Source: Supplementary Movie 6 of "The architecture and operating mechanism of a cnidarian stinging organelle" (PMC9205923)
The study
The authors use live and super-resolution imaging, 3D electron microscopy and gene knockdown in the sea anemone Nematostella vectensis to study how its stinging organelles (nematocysts) fire. A nematocyst is a pressurised capsule holding a coiled thread, made of a short shaft and a long thin tubule bearing barbs.

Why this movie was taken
It is one of several high-speed recordings of discharge in living primary polyps. Animals were fed no marker gene for this; they were soaked as larvae in the reactive dye TRITC, which is taken up into nematocysts and labels the shaft and the tubule's barbs, but not the thread wall. Polyps were held under glass and acetic acid was dripped into the seawater to trigger discharge. Single grey channel, spinning disc confocal, 100x objective; brighter means more TRITC. One frame every 5 ms, with a printed clock from 0 to 1815 ms; scale bar 10 µm. The body region and the time since acid addition are not stated.

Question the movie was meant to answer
What happens to the labelled nematocysts and their threads during discharge, where, and how fast?

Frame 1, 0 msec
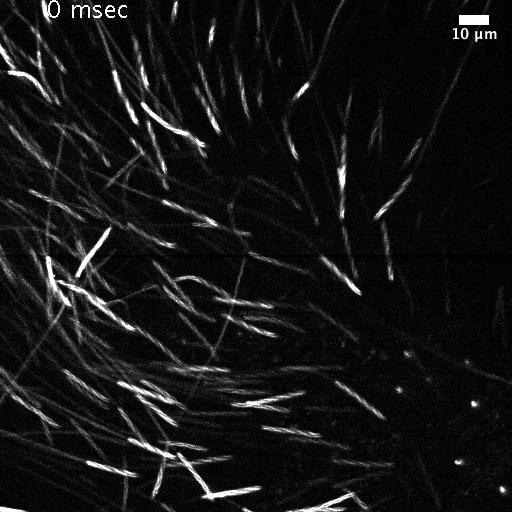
The system is a battery of stinging cells, or nematocytes, in a living sea anemone polyp. Each builds one nematocyst, a collagen-walled capsule held at very high osmotic pressure with an inverted thread packed inside. From other work, a trigger opens the capsule and the stored pressure and elastic energy drive the thread out in order: the compact shaft bursts through first, then turns inside out into a longer helical sleeve, and the barbed tubule everts through it, lengthening at its tip. TRITC marks shaft and barbs, so capsules and thread wall are largely unseen. Acetic acid replaces prey as the trigger, and the recording tests how quickly eversion proceeds.

Many nematocysts have apparently already fired by clock zero. Bright rods about 15–20 µm long, several with a twisted, two-stranded look, are probably everted shafts carrying helically arranged barbs. Some continue into much thinner, fainter lines tens of micrometres long, as expected of barbed tubules. The shafts fan out around a darker area with scattered bright spots, possibly the polyp's tissue with shafts seen end-on, though the anatomy is unstated. One frame cannot separate finished threads from those still everting, and some rods may be undischarged shafts.

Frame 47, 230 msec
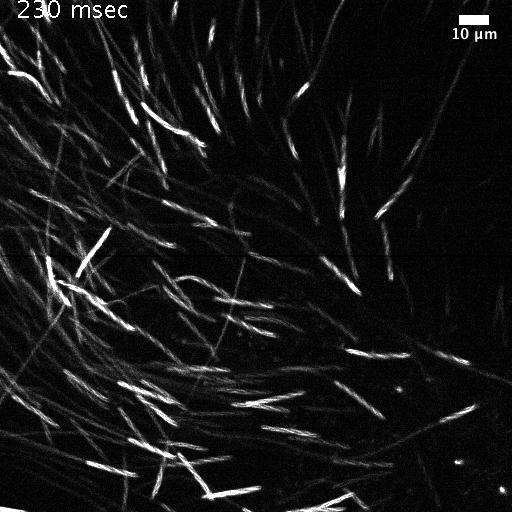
Three more nematocytes fire, each from a spot at the tissue, supporting the earlier reading that these spots are loaded nematocysts with their shafts seen end-on. The first stays compact through 110 ms, changes shape at 115 ms and by 125 ms is a shaft about 12 µm long. Its tubule follows steadily: the thread spans about 33 µm at 155 ms, nearly 70 µm at 190 ms and over 100 µm at 230 ms, so the tip advances at about 0.9 µm per ms while the shaft stays in place. This fits eversion at the tip, and the tubule's later dimming may reflect inverted, labelled barbs passing outward through it.

Two neighbouring capsules, about 20 µm apart, then fire within about 5 ms of each other at 205 ms, perhaps through shared acid arrival or by chance. By 220 ms one has a roughly 20 µm shaft with almost no tubule, whereas the other has a shorter shaft and a tubule already lengthening.

Farther off, a faint tip advances about 20 µm among older shafts between 150 and 200 ms, so not every earlier thread had finished. At least four spots remain unfired.

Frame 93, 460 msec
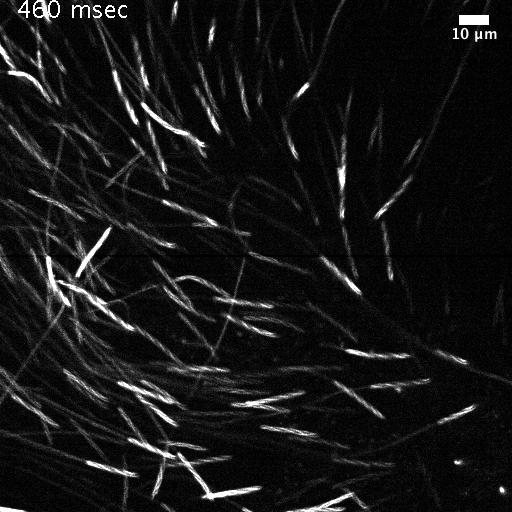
Another nematocyte fires, and its phases separate clearly. The shaft is absent at 345 ms and about 20 µm long by 360 ms, so it everts within some 15 ms. The tubule then creeps only about 5 µm by roughly 405 ms before accelerating: the whole thread reaches about 35 µm at 430 ms and 65–70 µm by 460 ms, near 1 µm per ms, passing an older shaft on the way. Eversion therefore appears to hesitate at the shaft-to-tubule transition, perhaps while pressure or friction adjusts. The shaft's base matches a very dim spot, while the brighter spot alongside persists, so brightness does not predict which capsule fires next.

One of the pair that fired at 205 ms also continues. Its tubule reaches an older shaft about 45 µm from its base by 260 ms, is hard to follow there, and what is probably the same thread reappears beyond it by about 375 ms and reaches roughly 145 µm by 460 ms. The other member of the pair shows only a stub of about 5 µm beyond its shaft, unchanged since about 250 ms, so its tubule has arrested or left the focal plane. Two other bright spots remain unfired.

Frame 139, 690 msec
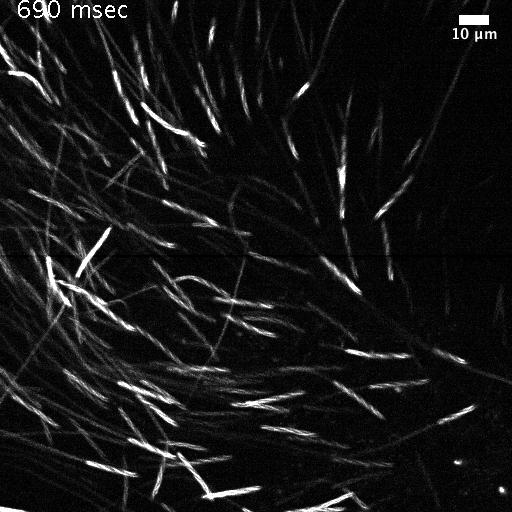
The battery enters a lull: no new shaft appears anywhere over these 230 ms, the older shafts hold their positions, and the two clearest bright spots, presumed loaded capsules, stay unfired. Continued acid exposure therefore does not produce a steady stream of discharges, consistent with staggered triggering.

The nematocyte that fired most recently finishes its visible advance early in this interval. Its tubule has already passed the older shaft it crossed, and by about 475 ms its tip is nearly 80 µm from the base, where it merges with older threads. The apparent hook beyond the crossed shaft is where this tubule overlies a fainter thread that was there before it fired, so it is no sign of a bend or a jam. Having crossed that shaft, the tubule was not stopped by it.

After about 475 ms the visible stretch of tubule only dims slightly and stays put. That could mean eversion has ended, or that it goes on at a tip hidden among the older threads: the wall is unlabelled and the barb signal weak, so a still outline does not prove completion.

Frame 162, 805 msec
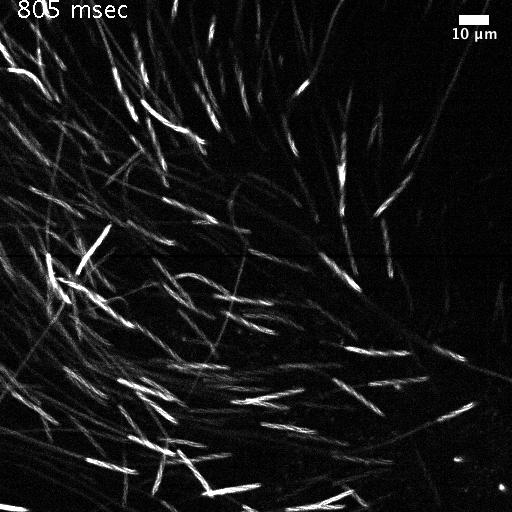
The battery stays quiet: no new shaft appears, and the two clearest bright spots, presumed loaded capsules, still have not fired. About 445 ms have now passed since the last shaft emerged, so the remaining capsules either have higher firing thresholds or have not yet met enough acid; the frames cannot separate these.

The most recently fired nematocyte shows no further change along its visible tubule. Since its tip is lost among older threads, this says only that the everted stretch is stable: once out, the tubule wall neither retracts nor collapses over hundreds of milliseconds.

From about 700 ms, spent shafts, tubules and unfired spots all shift together by about 1 µm in the same direction. Such a uniform shift is not discharge; it is probably slow movement of the whole polyp or preparation. The everted shafts and tubules otherwise keep their shape and relative positions.

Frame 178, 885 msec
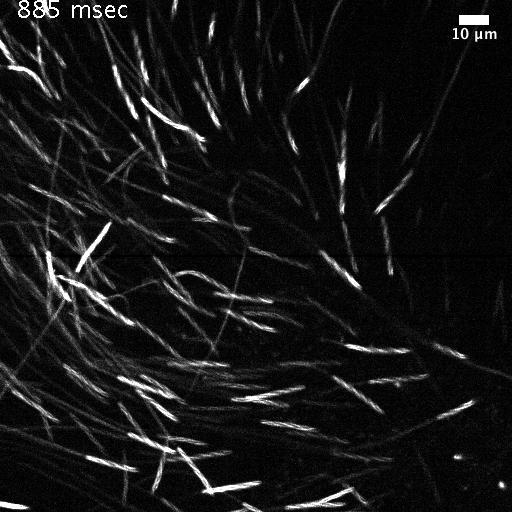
The battery remains quiet. No new shaft appears, and the two clearest bright spots, presumed loaded capsules, still have not fired, although about 525 ms have passed since the last shaft emerged. In contrast, each earlier shaft came out within about 10–20 ms, so a similar discharge among these visible capsules would have been hard to miss. The limit on activity is therefore probably the triggering of the remaining nematocytes, rather than the slowness of eversion itself.

The visible tubule of the most recently fired nematocyte again keeps its outline, but its tip lies hidden among older threads, so this does not show whether eversion there is complete.

Spent shafts, tubules and unfired spots shift together by a little under 1 µm with almost no change in their arrangement. This is probably whole-animal or preparation movement, perhaps polyp contraction or flow under the glass, rather than force from individual capsules.

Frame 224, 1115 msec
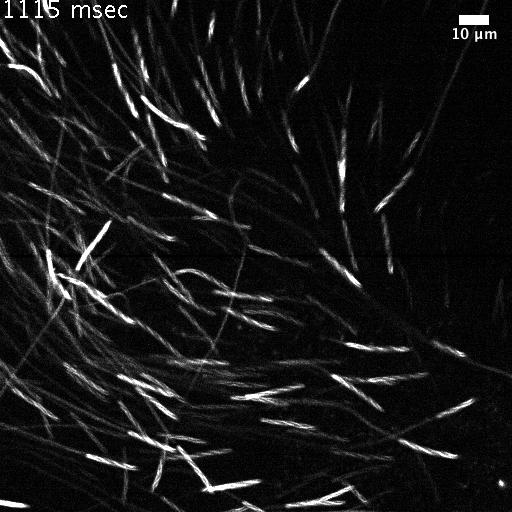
The lull ends with two nematocytes firing about 60 ms apart. The first is the capsule beside the shaft that emerged near 350 ms: its spot elongates at 935 ms and becomes a roughly 20 µm shaft by 945 ms. Its tubule then moves in steps, pausing between about 980 and 1020 ms, running some 25 µm farther by about 1040 ms, then turning aside among older threads.

The second, one of the two clearest presumed loaded capsules, is still compact at 995 ms, confirming that it was live. By 1000 ms a thick, dense shaft about 12 µm long projects from it with no visible tubule, and by about 1010 ms this is a twisted, two-stranded shaft about 20 µm long. This fits the compact shaft being ejected first, then turning inside out into the longer helical sleeve, both within about 15 ms. The tubule follows at about 1 µm per ms, putting the tip some 60 µm from the base by 1055 ms, where it meets older shafts and does not emerge by 1115 ms.

The other bright capsule, about 20 µm away, stays unfired, so local or capsule-specific triggering remains likely.

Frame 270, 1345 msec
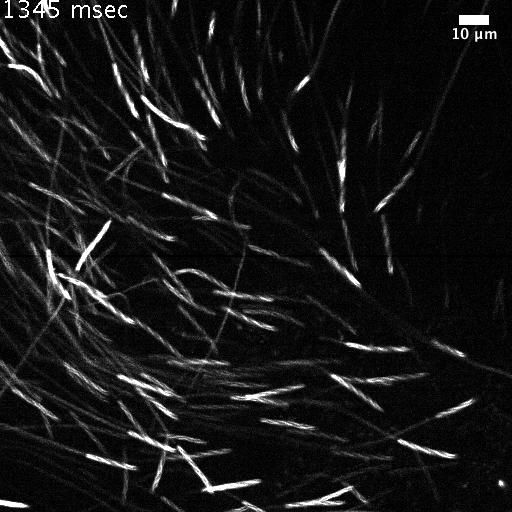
No new bright shaft appears, but the tubules of nematocytes already fired move again, so eversion proceeds in runs and pauses. One tubule, probably from the capsule that fired near 940 ms, gains about 20 µm between 1125 and 1155 ms in its new direction among older threads.

The tubule of the capsule that fired at 1000 ms had been lost among older shafts about 60 µm out since 1055 ms. A tip emerges beyond them at about 1205 ms and runs some 80 µm to the edge of the recorded field by 1310 ms, about 0.8 µm per ms. It is probably the same thread, held for some 150 ms and then released: its earlier stretch keeps its brightness until 1200 ms, then falls by about half by 1345 ms while its shaft stays equally bright. That timing favours labelled barbs inside the uneverted tubule being carried forward as the tip resumes; bleaching or slow focus drift would not begin then.

Beside that shaft's base a streak about 4 µm long appears at 1205 ms, waits, and lengthens by about 20 µm between 1320 and 1345 ms. It may be a smaller or out-of-focus nematocyst firing. The remaining bright capsule stays unfired.

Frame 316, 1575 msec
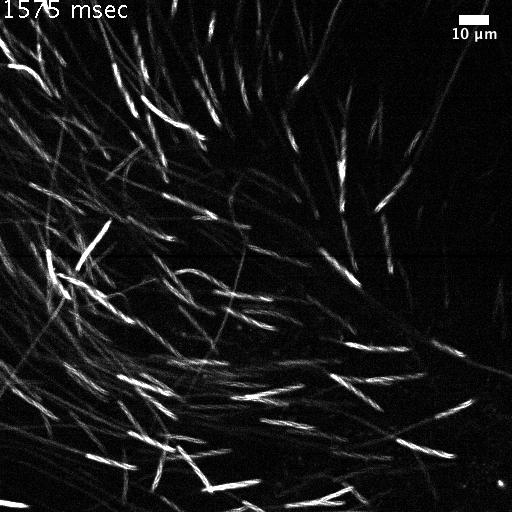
The battery falls quiet: no new shaft appears, and apart from a possible last few micrometres from the thin thread that lengthened up to 1345 ms, no tubule visibly extends over these 230 ms. More than 500 ms have passed since the last bright shaft emerged. The remaining bright, presumed loaded capsule is still compact. An earlier gap of similar length ended with a discharge, so silence alone does not show that the capsule is dead or the battery exhausted. Its threshold may be higher, or too little acid may have reached it.

The spent nematocysts show no sign of reversing. Their twisted shafts keep their length and their tubules stay extended, as expected if eversion is a one-way release of stored energy; in other work, nematocytes are single-use cells (PMC10617991). Some outlying shafts shift by roughly half a micrometre without changing length, probably through slight tissue or fluid movement rather than renewed eversion.

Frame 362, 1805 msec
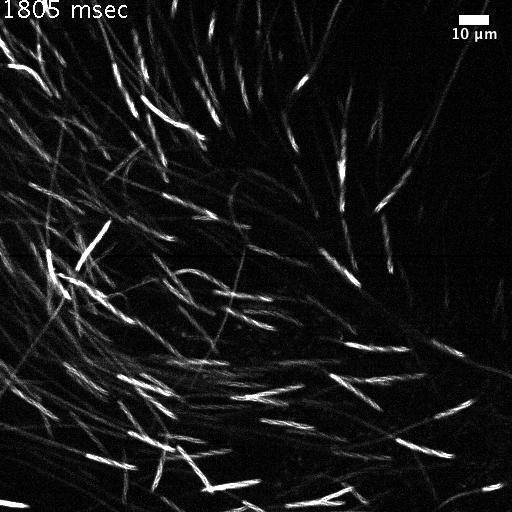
The last clearly visible presumed loaded nematocyst fires, about 650 ms after the previous bright shaft emerged, showing that its silence reflected delayed triggering, not a dead capsule. Its spot begins to change at 1650 ms, is a short bright shaft by 1660 ms, and by 1685 ms carries a thin curved tubule, over 20 µm in all. Both of the brightest spots have now discharged, strengthening their identification as loaded nematocysts.

The tubule gained roughly 15 µm within about 25 ms, so its tip advanced at about 0.6 µm per ms, within the range of the earlier threads, before leaving the recorded field. It then dims by about half to 1805 ms while the shaft stays bright, again as expected if labelled barbs passed through toward a tip now out of view. Only about 7 µm of shaft shows, because it is tilted out of the focal plane or because this is a smaller nematocyst; in other work, Nematostella carries barbed nematocysts of at least two sizes (PMC3145756).

The other spent threads hold their shape and position, so this capsule's discharge left its neighbours undisturbed.

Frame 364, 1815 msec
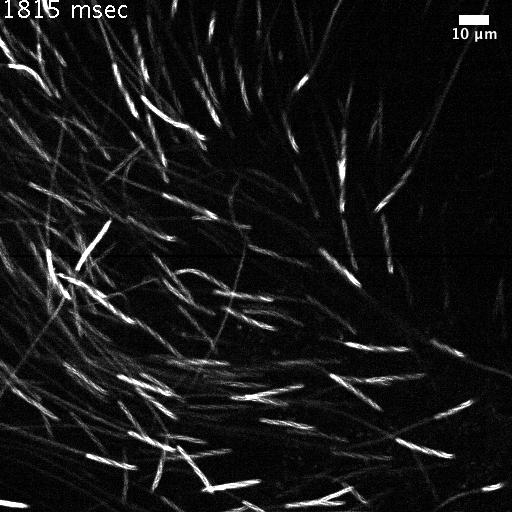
The battery does nothing new in these last 10 ms: no capsule fires, no spent thread changes length, and the last nematocyte to discharge keeps the same short, bright shaft. Its tubule has run out of the recorded field, so its steady outline cannot show whether eversion has ended.

Across the recording, each nematocyte acts fast once triggered. The shaft is out within about 10–20 ms, and the tubule then advances at roughly 0.6–1 µm per ms while it is moving. Some tubules run on smoothly, but others hesitate for tens of milliseconds, and one probably for about 150 ms, before moving again, often where they meet older threads. Firing across the battery is spread over more than 1.5 s, although one neighbouring pair fired almost together. The spread therefore probably arises in triggering, through uneven acid arrival or differing capsule thresholds. Because the time of acid addition is unknown, the movie cannot give the delay from stimulus to discharge.

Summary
Each nematocyte in this sea anemone polyp holds one pressurised capsule. From other work, stored pressure and elastic energy drive the compact shaft out; it then turns inside out into a helical sleeve through which the barbed tubule everts. Many threads were already out at 0 ms, and seven more nematocytes clearly fired, beginning at about 115, 205 (a neighbouring pair), 350, 935, 1000 and 1650 ms. A thin thread without a bright shaft, seen from 1205 ms and lengthening at 1320–1345 ms, may be an eighth. In each clear case a compact spot, probably a loaded shaft seen end-on, was replaced by a shaft within about 10–20 ms. Tubules usually followed, advancing at roughly 0.6–1 µm per ms while moving, but several paused and resumed, and one showed only a stub. Spent shafts held their shape to 1815 ms. Each shaft discharge is therefore fast, tubule eversion can be stop-and-go, and triggering across the group is staggered, through uneven acid arrival, differing thresholds or chance.

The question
The movie answers partly. Loaded nematocysts at the tissue became everted shafts that stayed in place while tubules extended beyond them. The change from a dense 12 µm shaft to a twisted 20 µm one between 1000 and 1010 ms best separates shaft ejection from shaft eversion. One thread passed 100 µm by 230 ms, and two others, if followed correctly behind older shafts, reached about 145 µm by 460 ms and about 150 µm by 1310 ms. In other work the small barbed nematocysts of Nematostella have tubules of 90–110 µm and the larger type about 180 µm (PMC3145756), so the longest threads probably belong to the larger type. The movie does not show the body region, the delay after acid, the capsule or thread wall, or when tubule eversion finished, because tips were lost among older threads or at the edge of the field.

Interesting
1. Tubules hesitated and then ran on: after the shaft was out (360–405 ms), and probably for about 150 ms among older shafts (1055–1205 ms). Obstruction, friction inside the everted thread or a fall in capsule pressure could each cause this. I am confident of the slow phase after the shaft, less of thread identity across the later gap. Isolated capsules fired with and without obstacles, imaged with a thread-wall label, would test it.

2. Firing came in bouts, one pair within about 5 ms, and spot brightness did not predict order: one bright capsule fired first and another last. Thresholds may vary with cell maturity, acid may arrive unevenly, or seven events may cluster by chance. My confidence in any cause is low. Uniform acid delivery with a pH or calcium reporter, across many polyps, could separate these.

3. Tubules dimmed after extending while their shafts stayed bright. In the thread that resumed near 1205 ms, dimming began only then, which favours labelled barbs being carried forward inside the uneverted tubule over bleaching or slow focus drift. The dimming and its timing are clear, but barb transit itself is not seen here. A thread-wall label imaged with TRITC in fast volumes would test it.

